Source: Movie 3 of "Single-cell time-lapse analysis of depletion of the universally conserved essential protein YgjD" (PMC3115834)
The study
The authors put the essential Escherichia coli gene ygjD under an arabinose-inducible promoter (Para), so that arabinose turns it on and glucose represses it. They follow single cells growing into microcolonies and track size, elongation and division across generations as YgjD protein runs down.

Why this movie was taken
It is the main depletion recording. Strain TB80 (Para-ygjD in an MG1655 background, relA and spoT intact, so able to make (p)ppGpp) was pre-grown with arabinose, washed, and placed on an LB agar pad with 0.4% glucose at 37°C under a cover slip. Companion movies show TB80 on arabinose and wild-type MG1655 on glucose. Single panel, greyscale; no fluorescent marker is described for this movie, and cells appear dark on a grey background (looks like phase contrast, not stated). 150 frames, one every 2 min, about 5 h in all; no printed clock. Scale bar 5 µm.

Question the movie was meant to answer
How do growth, division and cell size behave over successive generations after ygjD expression is switched off?

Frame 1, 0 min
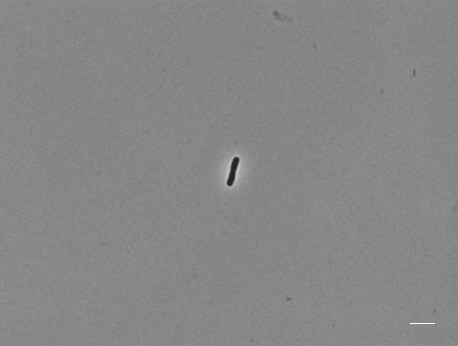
The founder is a single *E. coli* cell about to finish a division using YgjD made before the switch to glucose. It is a straight rod nearly 6 µm long and about 1 µm wide, with a shallow waist at its middle, where the FtsZ-driven division machinery is presumably drawing the envelope inward to separate two equal halves. That size and shape are typical of a late-cycle cell growing fast in rich medium, so nothing yet suggests a shortage.

In such cells, ribosomes set the pace of mass increase, wall synthesis along the flanks lengthens the rod, and division at mid-cell returns each daughter to birth size. YgjD (also called TsaD) is known from other work to help make the t6A modification on tRNAs that read ANN codons, which supports accurate, efficient translation.

Glucose now represses Para, so new ygjD transcription should be nearly off, but existing protein is lost mainly by being shared out at each division, roughly halving per generation if it is stable. The experiment therefore asks how many generations the inherited stock supports, and whether elongation and division fail together or separately. Because relA and spoT are intact, the cells could also answer a translation defect with (p)ppGpp, which restrains growth.

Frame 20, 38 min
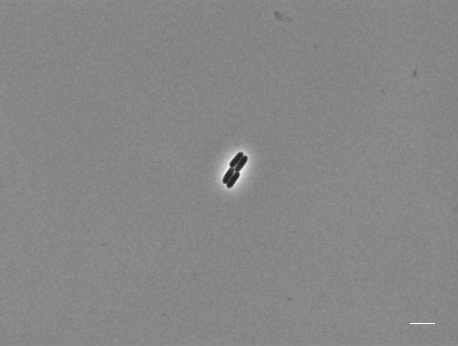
The inherited YgjD, or the tRNAs it has already helped modify, still supports a normal cell cycle: the founder finishes its division and both daughters grow and divide again. The founder's waist deepens by 6 min, and by 12 min its daughters have separated and their new poles have slipped past each other. They then elongate side by side, probably kept close by adhesion and the confining pad. By 32 min both are pinched at mid-cell, and by 38 min there are four cells, each about 3.5–4 µm long.

The two rounds of separation lie about 26 min apart, so elongation and division remain coupled. The sisters keep nearly the same timing, which suggests they received similar shares of growth machinery. The newborns are not obviously smaller than the previous generation.

If YgjD is stable and repression complete, each cell now holds roughly a quarter of the founder's amount. That dilution has produced no visible defect, so the starting stock probably exceeded the immediate need.

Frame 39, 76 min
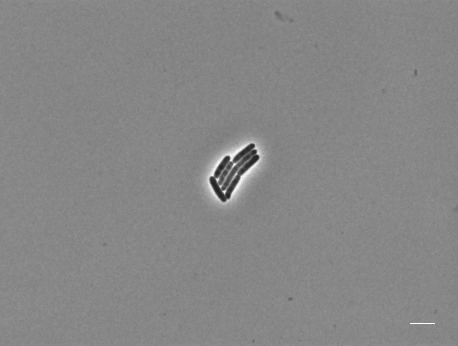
The third generation still grows quickly and divides, but the sisters no longer keep the same timing. All four cells elongate through 56 min; one outer cell and one in the neighbouring pair have separated or nearly separated by 64 min, while another outer cell stays a single rod of 8–9 µm at 70 min and divides by 76 min. The colony now holds about eight cells, though the boundaries in the crowded centre are hard to resolve.

Cell mass, judged from colony area, rises roughly threefold in 38 min, a doubling time near 23–25 min. That is faster than in the first interval, so biosynthesis has not slowed and there is no sign of (p)ppGpp-like growth restraint. The late divider's daughters begin near 5 µm, longer than the previous newborns, because elongation continued while septation lagged. One late lineage could be ordinary variation or adjustment to the LB pad rather than YgjD shortage. If YgjD is stable, each cell holds about one-eighth of the founder's amount.

The elongating rods also push on one another, bending some and folding one end-to-end sister pair into the cluster.

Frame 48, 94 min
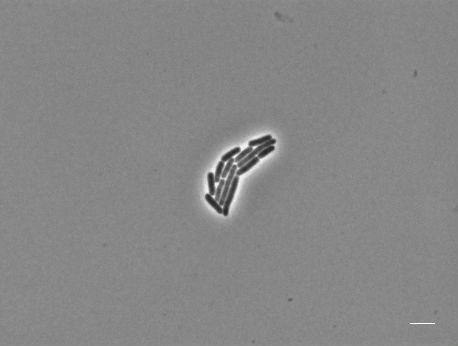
Fourth-generation cells are still elongating at an undiminished rate, while their divisions spread further out in time. Five cells complete separation in sequence: the outer cell at the far tip by 82 min, one at the opposite end and one inside the cluster by 88 min, and two more along the edges by 92 min. The colony goes from about eight cells to about fourteen.

Cell mass rises roughly 1.7-fold in 18 min, a doubling time of about 24 min, the same as before. Meanwhile about three rods reach 8–9 µm without a clear septum, so septation timing varies more than growth does. One edge cell also splits unequally, into daughters of roughly 3.5 and 5 µm. Both could be ordinary variation or early weakening of division control; too few cells are involved to tell.

Biomass is now roughly twelvefold the founder's, so stable YgjD would be diluted about as much, probably still enough to sustain the tRNA modification that fast translation needs.

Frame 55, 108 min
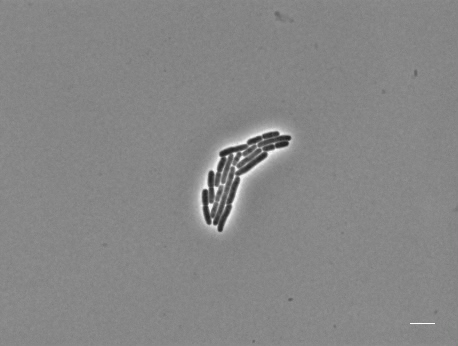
Division now comes early in several lineages while elongation is only slightly slower, so cell size spreads out. Cell mass rises about 1.4-fold in 14 min, a doubling time near 28 min against about 24 min in the previous interval. That small lengthening may be the first trace of slowing.

Septation resolves the overlong rods: one near the tip has split by about 100 min and one along the inner edge by 106 min, leaving daughters near 6 µm. At the tip, two shorter cells divide by 104 min at only about 5–6.5 µm, giving newborns of 2.5–3.5 µm, smaller than earlier generations; outer-edge pairs follow by 108 min. The colony holds just over twenty cells.

The unequal sisters from the last interval behave unexpectedly: the shorter divides first, while the longer reaches about 7.5 µm undivided. Smaller newborns could be an early depletion effect on division control or ordinary variation. Stable YgjD would now be seventeen- to eighteenfold diluted.

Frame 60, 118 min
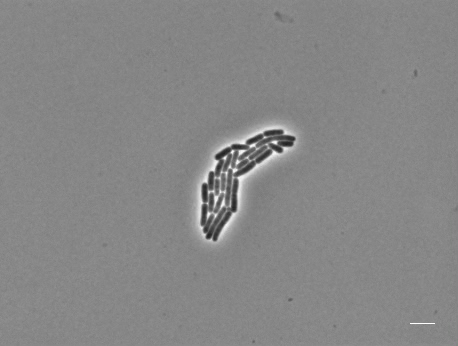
Mass increase and septation still work in most lineages, but elongation is slowing. The colony gains about 1.2-fold in 10 min, a doubling time near 35 min against roughly 28 min before, continuing the small lengthening of the previous interval. It could reflect undermodified tRNAs slowing translation or (p)ppGpp restraint, which the frames cannot separate. Spent medium is an unlikely cause: in a companion recording, wild-type cells on the same glucose medium double about every 20 min at this age.

Division continues: an outer-edge cell of about 5.5 µm splits by 112 min into daughters that reach about 3.3 µm, and the 7 µm rod on the inner edge separates by 116 min into sisters near 4 µm. The colony holds nearly 30 cells. The curved rod at the tip instead reaches nearly 8 µm without clear separation, so septation timing remains variable.

Growth pressure also rearranges the cells: the outer flank packs against its neighbours by 110 min, and the small tip sisters buckle apart at their shared new poles by 118 min.

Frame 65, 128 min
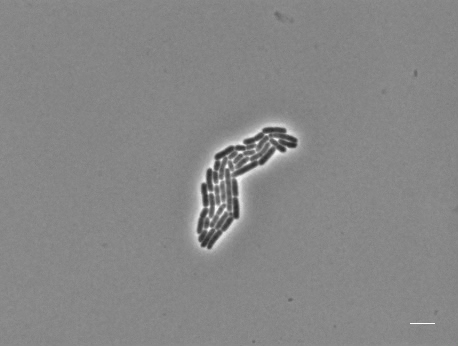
Division now clearly outpaces mass increase, so the average cell is shrinking. The colony gains only about 1.16-fold in 10 min, a doubling time of roughly 45 min against about 35 min before, which strengthens the case for slowing. Meanwhile it rises from nearly 30 to about 45 cells, though the crowded bend makes this count approximate.

Septation resolves long rods: the curved tip rod and two 7 µm rods at the opposite end all separate by about 124 min. Short cells divide too. By 128 min an outer-edge cell near the bend, only about 3.5 µm long, has split into daughters near 2 µm, as have a few neighbours. One interior rod still reaches about 8 µm without a clear septum.

Septum assembly is therefore not failing; many lineages commit to it at smaller size. Undermodified tRNAs may be slowing translation and raising (p)ppGpp, which in other work shortens *E. coli* by promoting division (PMC10746185). Wild-type cells on the same medium keep their fast growth at this age, so the pad is an unlikely cause. Stable YgjD would be about 25-fold diluted.

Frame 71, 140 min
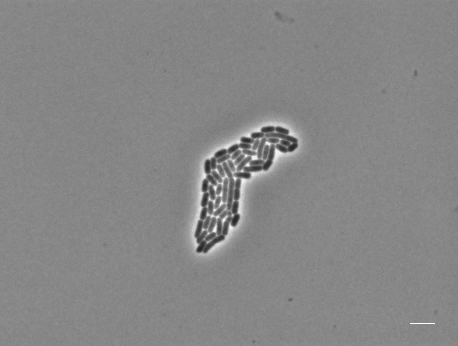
Mass increase slows a little further while division continues, so reductive division now runs through most of the colony. The colony gains only about 1.17-fold in 12 min, a doubling time near 50 min against about 45 min before. There are now about 55 cells, so division again outpaces growth.

Rods of about 4–5 µm split along both arms. A tip-edge cell, an outer-flank cell and one at the bend separate by about 134 min, leaving daughters near 2.5 µm. By 136 min the longer rod at the inner bend has also split, and one inner-edge daughter is then pushed outward.

Edge cells with free space beside them slow too, so crowding alone is unlikely to explain it. Nor is the pad likely to be failing, because wild-type cells on the same glucose medium still double every 20 min or so at this age. Impaired translation fits, with already initiated chromosome cycles probably running on to division; (p)ppGpp may be adding to the tilt toward small cells. Stable YgjD would be nearly 30-fold diluted.

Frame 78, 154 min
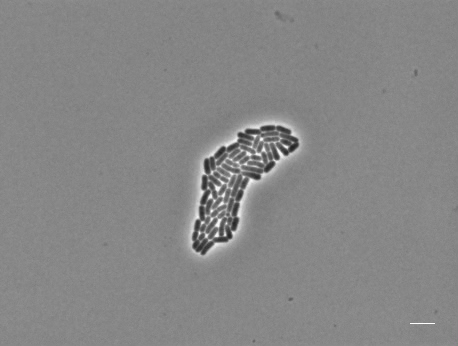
The colony keeps dividing on slow growth, and its cells are converging on a small size. Edge cells that stay whole lengthen only about 1.15–1.2-fold in 14 min, a doubling time of roughly 55–70 min. That overlaps the previous estimate, so slowing has persisted but any further drop is uncertain. Cell number rises from about 55 to roughly 70.

The remaining long rods now septate: the curved 6 µm rod near the upper tip and the lower-tip rod separate by about 148 min, the latter's daughters folding apart. The long rods beside the inner bend follow by about 152 min, and a 4 µm outer-flank rod by 154 min. Most cells are now about 2–3.5 µm long, with no filaments or lysis visible.

Lineages that had lagged in septation thus join the rest, suggesting a colony-wide shift rather than failure in a few cells. (p)ppGpp restraint following undermodified tRNA still fits, but is not measured here. Stable YgjD would be about 30-fold diluted.

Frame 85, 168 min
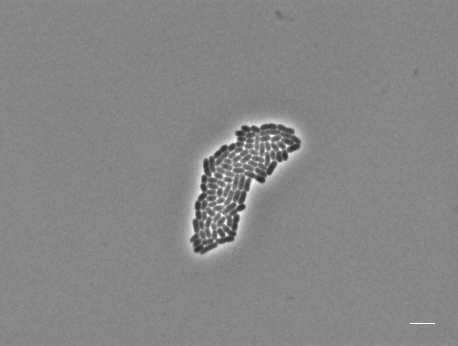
Reductive division continues: the cells gain little mass in this interval, yet septation spreads through both arms and turns rods into short, almost oval cells. Intact outer-flank rods lengthen only about 1.1-fold in 14 min, and the colony's area rises about 1.13-fold, a doubling time near 80 min. Cell number climbs from about 70 to roughly 100, although the packed interior makes both counts approximate.

An outer-flank cell splits by about 158 min, and the radially arranged rods near the upper tip follow by about 166 min. Many interior cells are now only about 1.5–2.5 µm long, while a few 3–3.5 µm rods remain undivided. Dividing cells also push neighbours outward along the inner edge.

The division machinery therefore still works as biosynthesis falters. Undermodified tRNAs probably slow growth while committed chromosome cycles finish. The role of (p)ppGpp looks more like favouring division than braking growth: in a companion recording, a YgjD-depleted strain that cannot make it slows too, yet its cells are visibly longer. Stable YgjD would be nearly 40-fold diluted.

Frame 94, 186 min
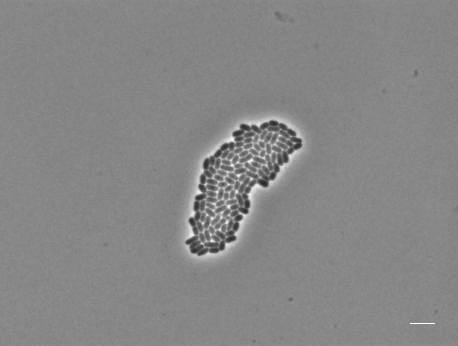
Growth has become very slow, and the last long rods are using up the remaining scope for reductive division. The colony's area rises only about 1.1–1.2-fold in 18 min, a doubling time of roughly 70–130 min, so mass increase has probably slowed again.

Septation is still effective. The 3–3.5 µm rods along the upper tip resolve into short pairs by about 172–176 min. The parallel rods at the inner bend stay long through 176 min, then tilt and give way to shorter cells by 184 min, and the lower-tip rod separates too. Most cells are now about 2 µm long, with no filaments or lysis visible.

Cell number reaches roughly 130, an approximate count, so division itself may be slowing as few oversized cells remain. That would fit committed chromosome cycles finishing while restrained growth, perhaps through (p)ppGpp, permits few new ones, but neither is measured here. Stable YgjD would be about 40-fold diluted.

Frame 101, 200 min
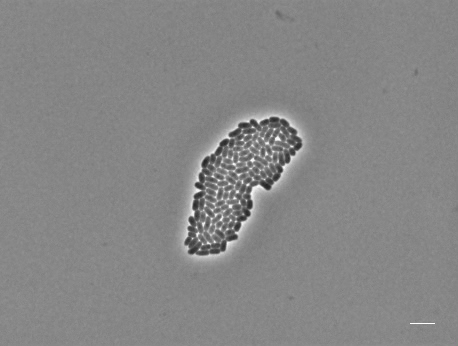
Mass increase stops falling and settles at a slow, steady rate, and division now roughly keeps pace with it, so the shrinking of the previous hour eases. The colony's area rises about 1.12-fold in 14 min, a doubling time near 90 min and no slower than before. Cell number reaches about 135–140, leaving short cells of about 2–2.5 µm.

Several cells complete septation. By 194–196 min an outer-flank rod near the lower tip has become two short ovals, the rod jutting out just below it has split off a short inner cell, and an interior rod along the lower edge becomes a pair by 200 min. A small space opens between cells inside the upper tip by 196 min as they shift; no lysis is visible.

Cells now add mass at about the rate that division uses it, a small-cell cycle rather than an arrest. A low translation rate set by undermodified tRNAs would fit, with (p)ppGpp perhaps favouring division at small size; neither is measured. Stable YgjD would be nearly 50-fold diluted.

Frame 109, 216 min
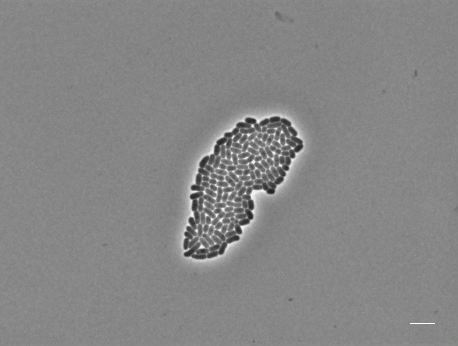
The depleted cells go on growing and dividing slowly. The colony's area rises about 1.1-fold in 16 min, a doubling time near 110 min, only a little slower than before, and cell number rises in step to about 150. Most edge cells are rods of about 2–3 µm that keep their neighbours, so wall synthesis and septation continue together at a low rate.

The expansion moves cells. The space inside the upper tip closes by about 208 min, so it was a packing gap rather than a lost cell. A cell on the upper outer edge is turned and squeezed outward by 216 min, and the lower-tip cells realign, opening a gap behind them. The rod jutting out beside the inner bend gives way to a shorter cell by 214 min, probably by dividing, and a rod pair just above it splits by 212 min.

No filaments or lysis are visible, so depletion looks like restraint rather than death at this stage. Slow translation by undermodified tRNAs still fits, with (p)ppGpp unmeasured.

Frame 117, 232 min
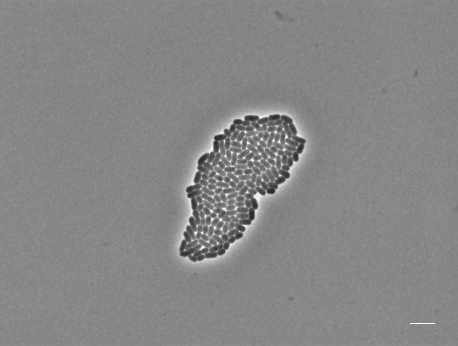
Slow growth still supplies enough material for regular divisions, so the depleted cells are restrained rather than arrested. The colony's area rises about 1.1-fold in 16 min, a doubling time near 2 h, only slightly longer than before. The number of cells keeps rising at about the same pace. One cell on the upper outer edge lengthens from about 2.3 to 2.7 µm without dividing, so single cells still add wall between divisions.

Septation is easy to see around the lower tip, where three edge rods of about 2.5–3 µm give way to short oval pairs by 226–228 min and a rod just inside them splits by 230 min. Slow expansion draws the arms together and narrows the notch at the inner bend. On the outer flank, two protruding cells come side by side by 224 min, and a cell higher up is turned outward by 230 min.

No filaments or lysis are visible. A low translation rate set by undermodified tRNAs could sustain this slow cycle, and (p)ppGpp could keep it at small size.

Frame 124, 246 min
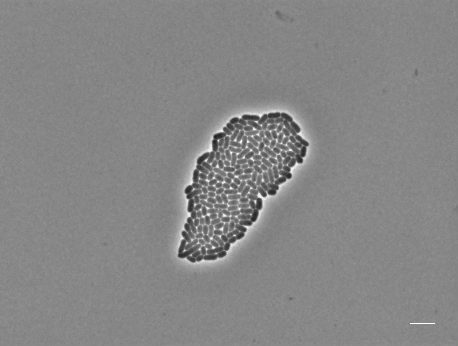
Growth continues at its low rate, and individual cells still draw on it unevenly. The colony's area rises about 1.08-fold in 14 min, a doubling time near 2 h that matches the last estimate, so the cells have not slipped into arrest. One rod on the top edge lengthens from about 2.8 to 3.4 µm without separating, faster than the colony average, while many edge cells barely change; a shallow constriction marks its middle by the end. Residual YgjD or modified tRNA may differ between lineages, or this cell may simply have more freedom to extend.

Septation persists: one of the two protruding outer-flank cells leaves a short oval at the edge by about 240 min, a neighbouring top-edge rod shows a mid-cell constriction by about the same time, and the colony now holds roughly 190 cells. Slow expansion turns cells at the upper tip and pushes an edge cell outward beside the inner bend.

No filaments or lysis are visible. Restrained translation still fits better than death, with (p)ppGpp involvement unmeasured. Stable YgjD would be roughly 60–65-fold diluted.

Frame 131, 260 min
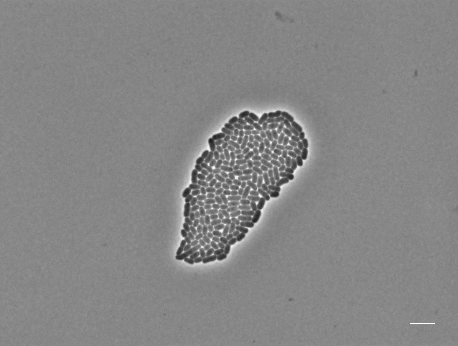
Slow growth is still carried through to division. The top-edge rod that had outgrown its neighbours separates by about 248–250 min into two cells, each a little under 2 µm long, which then tilt apart at their new poles. Its extra length was therefore a normal approach to division rather than the start of a filament. This lineage can still make enough protein and wall to complete a cycle, with its division machinery intact. The neighbouring top-edge rod, already constricted at mid-cell, bends there but has not separated by 260 min, so septum completion varies between neighbours.

Elsewhere many edge cells change little. The colony's area rises about 1.07-fold in 14 min, a doubling time of a little over 2 h, slightly slower than before. That expansion still moves cells: those protruding at the upper tip swing into line with the edge by 256 min, and the notch at the inner bend narrows further.

No filaments or lysis are visible. Residual translation with undermodified tRNAs remains plausible, and (p)ppGpp, unmeasured here, may favour division at this small size.

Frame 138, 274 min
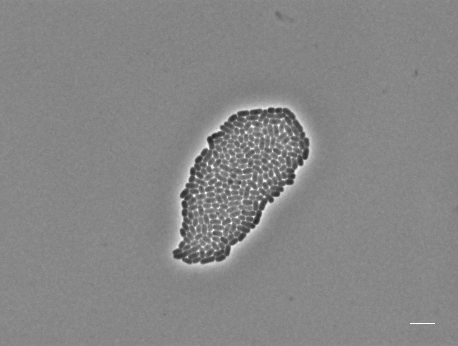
The depleted cells keep making a little new biomass, which feeds both continued division and movement in the packed sheet. The colony's area rises about 1.07-fold in 14 min, a doubling time near 150 min, slightly slower than before, with no sign of recovery.

Between 262 and 264 min, the cells flanking the notch at the upper end move together, and by 268 min they form an almost straight row. This closure takes minutes, much faster than growth, so it is probably stored growth pressure being released as cells slide. A cell beside the inner bend is squeezed outward from 264 min, and the lower-tip cells fan apart.

Septation remains functional: a rod of about 2.5 µm on the outer flank becomes two short ovals by 264–268 min, and the colony reaches roughly 230 cells, so division keeps up with growth. A few small interior cells look denser at times, perhaps because they tilt under compression. No filaments or lysis are visible, so restrained translation remains the better fit, with (p)ppGpp unmeasured.

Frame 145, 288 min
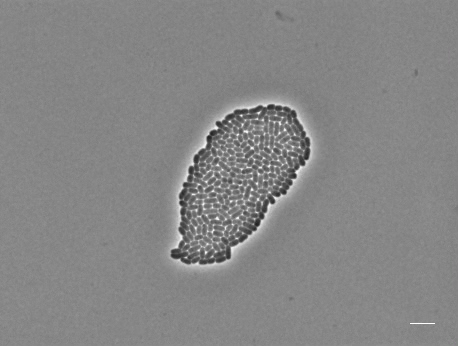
The cells still add mass this late in depletion, and the packed sheet keeps passing that growth to its edges as movement. The colony's area rises about 1.07-fold in 14 min, a doubling time near 150 min, the same as in the previous interval, so there is no clear turn toward arrest or recovery.

Division continues at a similar pace. A cell squeezed out at the inner bend splits from its inner half by about 276 min, the dark rod along the inner edge below it becomes two short ovals by 280 min, and a rod on the lower-tip edge separates by 288 min. The step on the upper outer flank persists through 280 min, then smooths by about 286 min as its cells slide into line. Above a patch of parallel rods, part of the top row is pushed outward by 286 min and a cell tilts across the offset.

Colony area, nearly 540 µm² against roughly 7 µm² for the founder, suggests that stable YgjD is nearly 80-fold diluted. With no visible filaments or lysis, translation restrained by undermodified tRNAs, perhaps with (p)ppGpp favouring division, still fits better than cell death.

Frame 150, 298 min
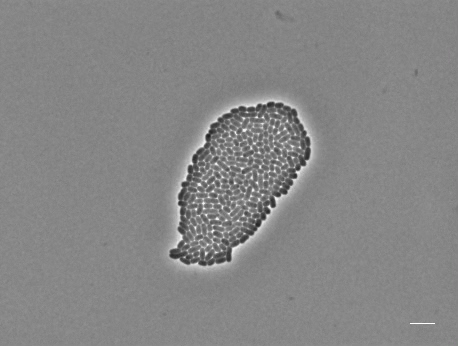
The depleted cells end the recording still viable-looking and growing slowly. The colony's area rises about 1.04-fold in 10 min, a doubling time of very roughly 3 h over so short an interval, so the cells show neither recovery nor full arrest.

Growth pressure keeps moving cells at the margin: one protruding from the upper outer flank swings into line by about 294 min, and the cell jutting from the inner bend turns parallel to the edge by 298 min. The patch of parallel rods below the top row gives way to shorter, less ordered cells, probably through some septation as well as tilting.

About 250–280 cells are present, twice the number at 200 min and about eight generations from the founder, with elongation slowing well before septation. No filaments or lysis are visible. Undermodified tRNAs slowing translation remain a good fit. The companion strain that cannot make (p)ppGpp separates the two effects: its growth slows as well under depletion, but at this age its cells are long rods that have almost stopped dividing. The small size here therefore probably depends on (p)ppGpp, while the slowing does not need it.

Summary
Early on, inherited YgjD supports a normal fast cycle. Ribosomes set mass increase, wall synthesis lengthens the rod, and mid-cell septation restores birth size. Glucose represses Para, so growth presumably dilutes the remaining protein.

Until about 94 min the founder's descendants grow fast, doubling about every 23–24 min once past the first, slower generation, although sister timing spreads from about 64 min. Growth then slows smoothly: the doubling time is near 28 min at 100 min, 35 min by 118 min, 50 min by 140 min and 80 min by 168 min, while septation continues and turns long rods into short rods and near-ovals. From about 186 min the two processes come roughly back into step. The colony goes on doubling every 90–110 min until about 216 min and every 2–2.5 h or more by the end, and cell number rises from about 135 at 200 min to 250–280 at 298 min. Most cells are then about 2 µm long, with no visible filaments or lysis.

YgjD loss probably undermodifies tRNAs and slows translation; the movie measures neither, nor (p)ppGpp.

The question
After ygjD is switched off, about four generations grow normally. Elongation then slows progressively while division continues, so cells become smaller: about 3.5–8 µm at 118 min, mostly 1.5–3.5 µm at 168 min. Small cells then persist in a slow cycle of growth and division rather than arresting. Septation is not what fails first. The companion movies support YgjD loss as the cause: wild-type cells on glucose and this strain on arabinose both keep doubling about every 20 min, as long rods, until they overfill the field near 170 min. Neither glucose nor the pad therefore explains the slowing up to then. A depleted strain unable to make (p)ppGpp slows too, somewhat later, but stops increasing in number by about 200 min and keeps lengthening. Slowing thus does not need (p)ppGpp, whereas small size probably does, in keeping with other work in which (p)ppGpp promotes division (PMC10746185). These are single colonies, and counts in the packed interior are approximate.

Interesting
First, slow growth alone may not make small cells. In a companion recording, wild-type cells on low chloramphenicol at first double only every 80–100 min yet stay long rods. Depletion may therefore send a specific signal, such as (p)ppGpp made when undermodified tRNAs stall decoding. Confidence is moderate that size and growth rate are separable, low on the signal. A (p)ppGpp reporter during depletion, with relA and spoT removed singly, would test it.

Second, growth stays normal until roughly twelvefold mass increase, then falls. This could mean excess YgjD, or a delay while modified tRNAs are diluted. Confidence in the delay is high, in its cause low. Tagged YgjD and t6A measured over time, from different starting arabinose levels, would separate them.

Third, growth does not stop even when stable YgjD would be about 80-fold diluted, and it is uneven: one top-edge rod reaches about 3.4 µm and divides by 250 min while many neighbours barely lengthen. Residual YgjD, Para leakage or edge freedom could explain this. Confidence is moderate that cells differ, low on why. A Para reporter in single cells growing in microchannels would test it.

